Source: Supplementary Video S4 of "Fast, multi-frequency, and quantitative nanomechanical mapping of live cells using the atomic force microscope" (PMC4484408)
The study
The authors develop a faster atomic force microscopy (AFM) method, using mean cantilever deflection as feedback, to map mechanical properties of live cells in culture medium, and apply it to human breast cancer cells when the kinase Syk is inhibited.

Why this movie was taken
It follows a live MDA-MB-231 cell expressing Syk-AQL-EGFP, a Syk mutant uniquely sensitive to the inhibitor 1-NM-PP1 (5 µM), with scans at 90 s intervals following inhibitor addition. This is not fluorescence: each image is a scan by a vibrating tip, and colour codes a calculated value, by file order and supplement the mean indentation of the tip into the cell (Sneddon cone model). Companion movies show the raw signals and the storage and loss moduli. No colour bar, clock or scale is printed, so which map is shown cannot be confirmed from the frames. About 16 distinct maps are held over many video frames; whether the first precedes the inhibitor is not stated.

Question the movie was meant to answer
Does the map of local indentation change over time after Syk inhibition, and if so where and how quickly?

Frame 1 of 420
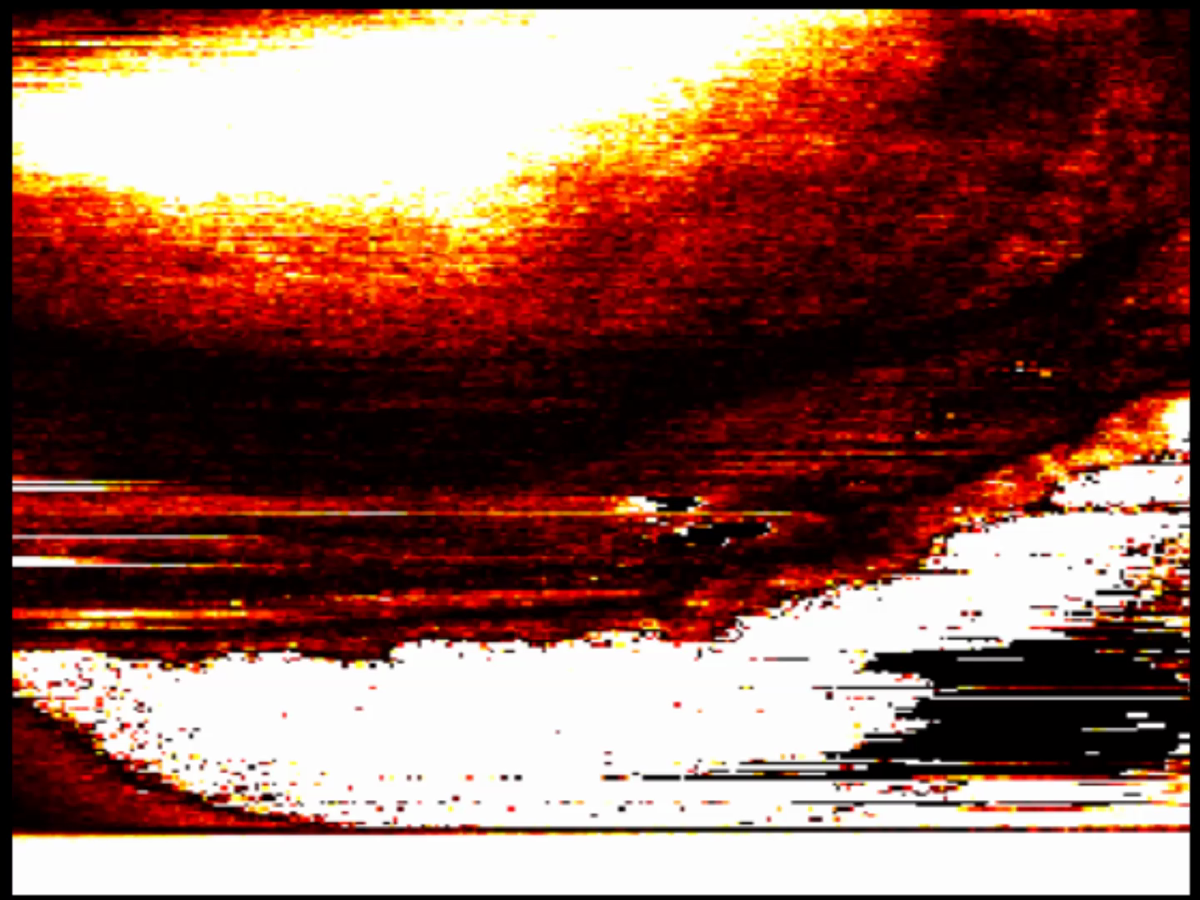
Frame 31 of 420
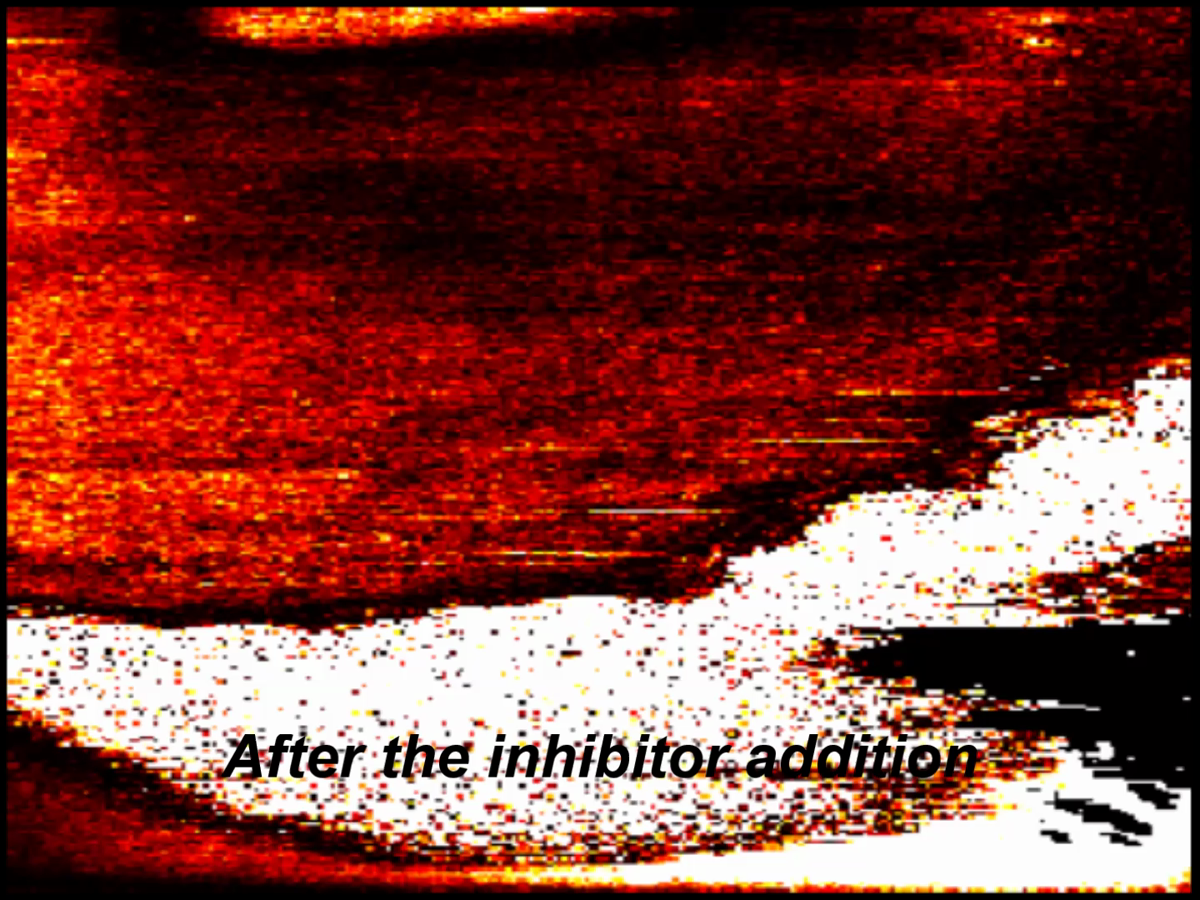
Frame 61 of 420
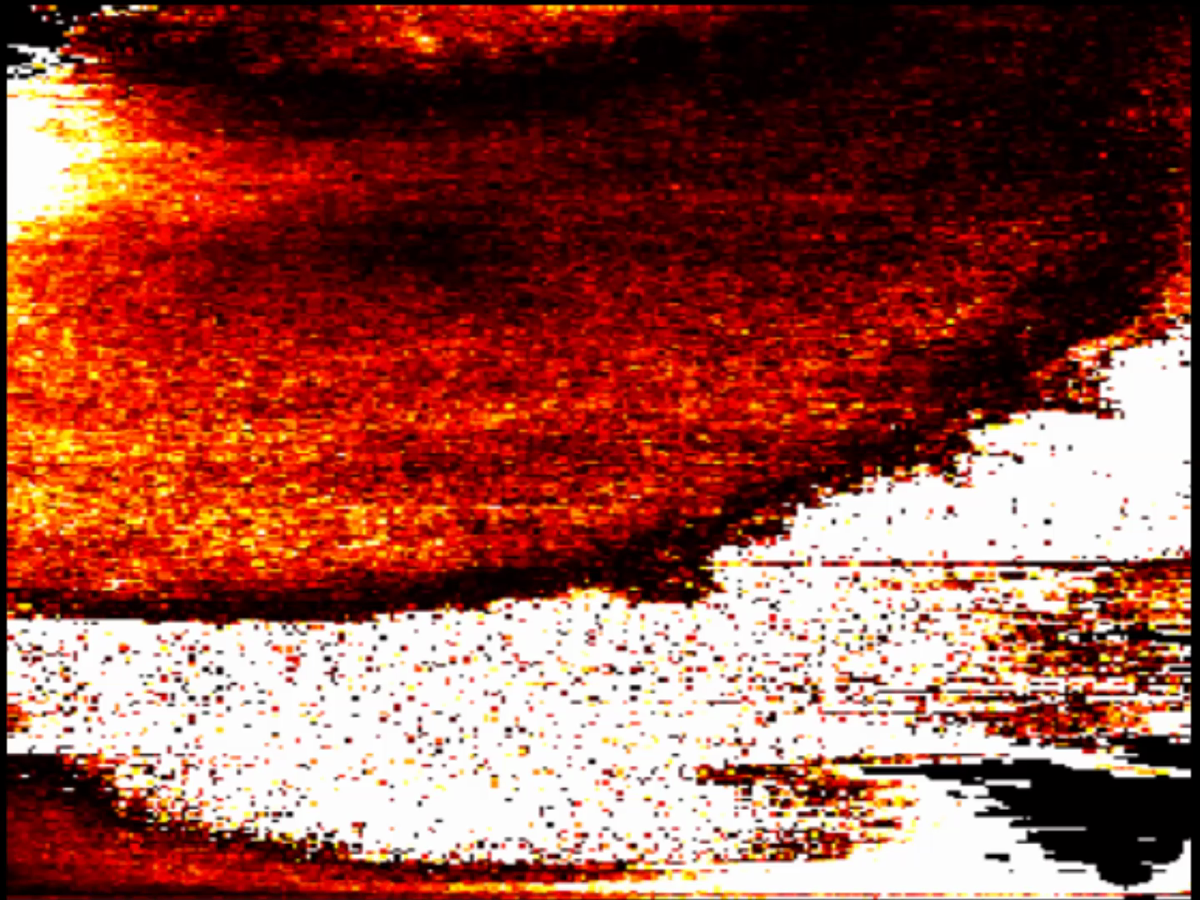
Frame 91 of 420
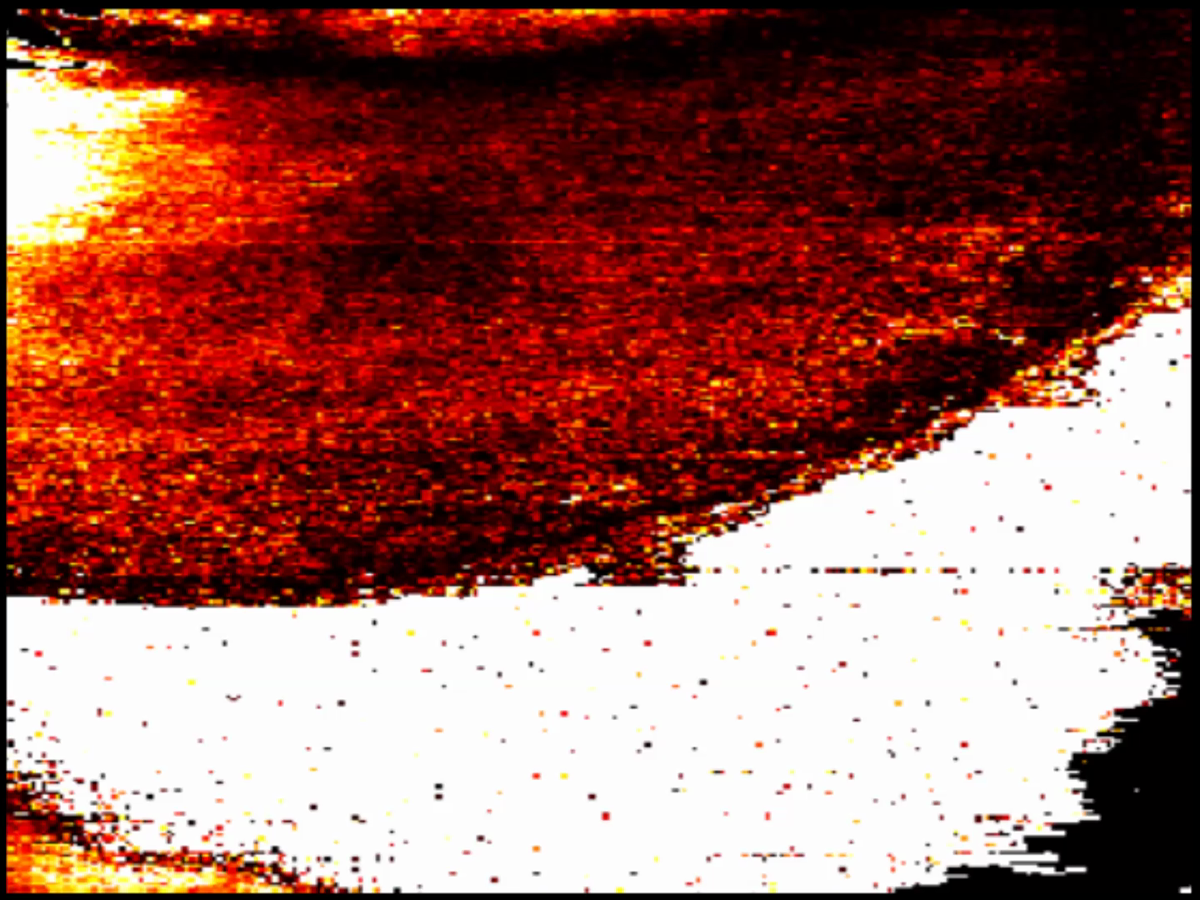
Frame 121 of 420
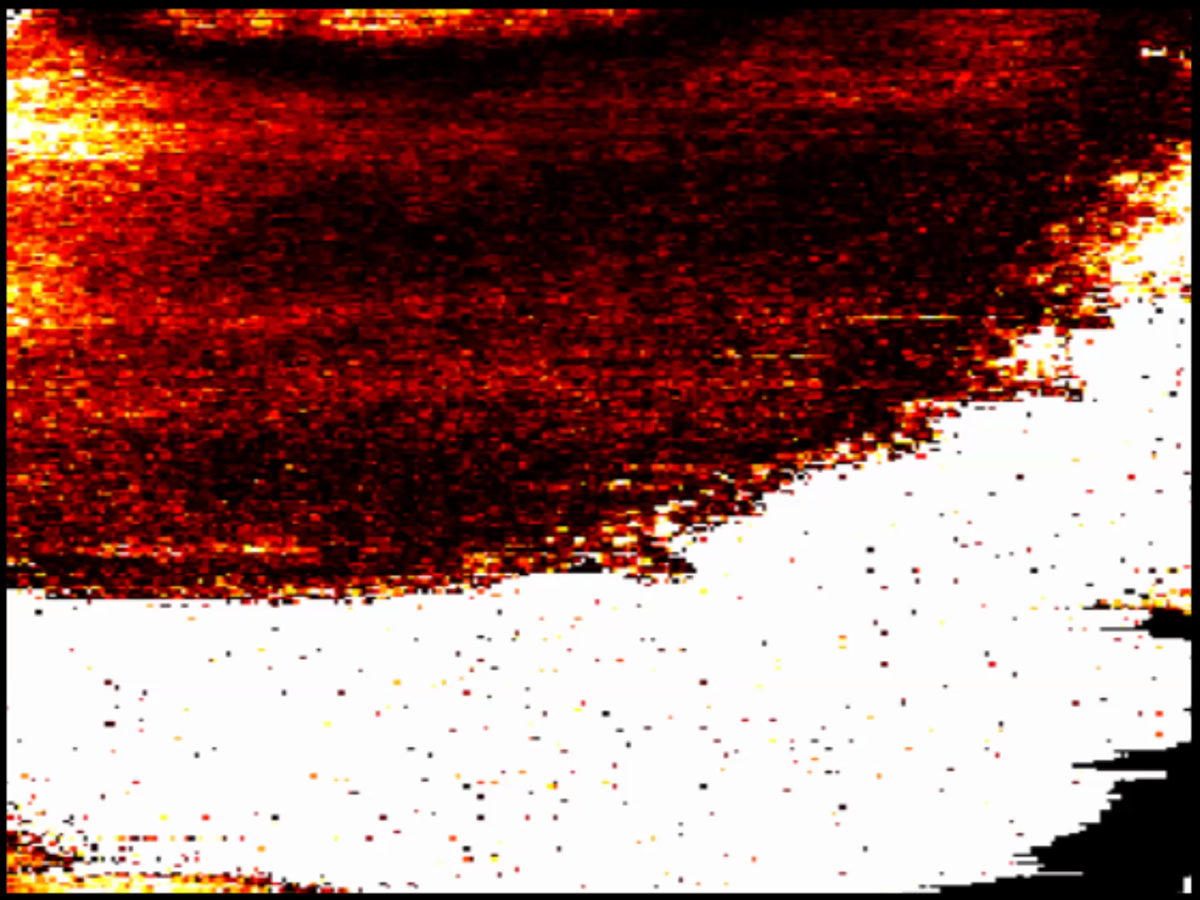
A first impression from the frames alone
Body and peripheral belt change in opposite directions across the first inhibitor-labelled map, and only the body change lasts. Seen: the broad saturated body zone is lost by 31 while the low-valued belt rises and rises again at 61; the belt then falls back by 121 but the body does not recover. Inference: if the map is modulus, Syk-AQL loss may release cortical tension over the body and briefly load the periphery. A moved nucleus, a changed scan position, or changed contact when drug was added could contribute. The opposite signs argue against a single calibration factor.

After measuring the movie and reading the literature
Stiffness map flips between scans, cause unproven
In one cancer cell, the stiffness map fell over the cell body and rose briefly near the edge just after a drug was added, but the measuring signals were also still settling where the tip was not pressing on anything, so the flip cannot be credited to the drug.

The reader saw something real, in one cell. Over the cell body the map falls from saturation (0.99) to 0.07 between the first map and the first labelled as after inhibitor, and stays low. The belt behind the margin goes 0.02, 0.20, 0.28, 0.20, 0.11. In the first step 17 of 17 belt blocks rise and 14 of 14 body blocks fall, and measuring from the moving margin keeps the pattern.

The map is storage modulus, not indentation: the supplement's still for Movie S5 is this movie's first frame, while its Movie S4 still matches the last file. Modulus and indentation come from the same three signals, so one inverting with the other is no second witness.

Whether Syk loss caused it is untested. There is one map before the label, incomplete and streaked, no vehicle or Syk-null AFM scan, and the only published control is adhesion. The five companion movies are the same scans. The one other cell is reported to gain high-modulus area after inhibitor, so 0 of 1 repeats.

The raw signals point to the measurement. At the first step the feedback deflection rises over 88% of the cell and phase falls over 99%. Belt amplitude and phase then decline smoothly to a plateau, without a pulse. Amplitude also declines where the tip is not loaded, in 3 of 3 steps and not steadily thereafter, in 54%, 90% and 98% of pixels. Local cell stiffness cannot do that; settling or fluid coupling can. After map 2 the belt value is the difference of two large opposing drifts: amplitude alone would take it to 0.05, phase alone to 0.45, and removing the whole-cell drift shrinks the peak from 0.29 to 0.23. A later paper warns that fluid coupling differs between nucleus and periphery, so the reader's point that opposite signs exclude one calibration factor is fair but does not exclude the instrument.

Against my reading: unloaded signals are saturated in maps 1 and 2, so the instrument's own jump there cannot be measured. Map 1's own conversion, applied to map 2's signals, still gives the inversion (belt 0.15, body 0.11), so it is in the raw signals. Phase change is graded, not uniform. The body fall is in loss too and is no rigid shift. Unloaded pixels are few.

I keep: observation confirmed in 1 of 1 cell; Syk interpretation not supported; changed measuring state most likely, at 60% rather than more. Repeated pre-drug scans, a vehicle addition and free-amplitude readings would settle it.

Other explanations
1. Real body change (perinuclear region or nucleus moving, thinning, spreading) with the belt pulse from settling: about 22%. For: body fall is in storage and loss, is in raw signals, lasts, is not a rigid shift; the low-A1 zone shrinks to the top edge. Against: A0 and phase spots stay near the same place in maps 1-4 (by eye); no height map of this cell.
2. Real opposite regional response caused by Syk-AQL loss: about 12%. For: timing and size. Against: one pre-label map, no AFM control, no belt pulse in raw A1 or phase, 0 of 1 other cells.
3. Scan shift alone: under 3%. Margin moved 12-28 of 300 px; the saturated zone's lower edge was at 66 px in map 1 and no such zone remained in map 2.
4. Display: about 3%. Raw patterns changed, but a different display range for map 1 cannot be excluded; its A1 frame is cropped differently.

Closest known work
PMC4484408 (source, opened): same movies; does not describe the inversion; its other cell is reported to go the other way in the body.
PMC8752865 (nearest on mechanism, opened): same multi-harmonic method, fibroblasts and MDA-MB-231; says cantilever-to-surface fluid coupling alters A1 and phase, differs between nucleus and periphery, and can cause significant local property artefacts before contact. Differs: no Syk or drug step in the passages read.
PMC7699791 (opened): review; moduli are comparable only when all conditions are preserved.
PMC7147091 (opening seen only): another Syk inhibitor, no proliferative or invasive change; not mechanics.
Seven searches found no opposite body and edge stiffness change after Syk inhibition. Left as new: only the unexplained body fall in one cell, and the file-order mismatch.

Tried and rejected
Cross-correlation of map 1 to 2: r 0.11-0.28 with disagreeing shifts, unusable (later pairs up to 0.69); replaced by margin profiles and shift tolerance. Single phase offset: rejected, graded. Rigid shift as full cause: rejected. Changed conversion constants as a necessary cause: not supported, map 1's own converter reproduces the inversion. Deflection A0 as driver of the later belt pulse: rejected, A0 alone leaves it 0.22-0.24. Fixed corners for unloaded A1: rejected, they move in and out of contact. A check failed for a missing library; rerun as 29. kPa values not derived: colour proxy is not linear.

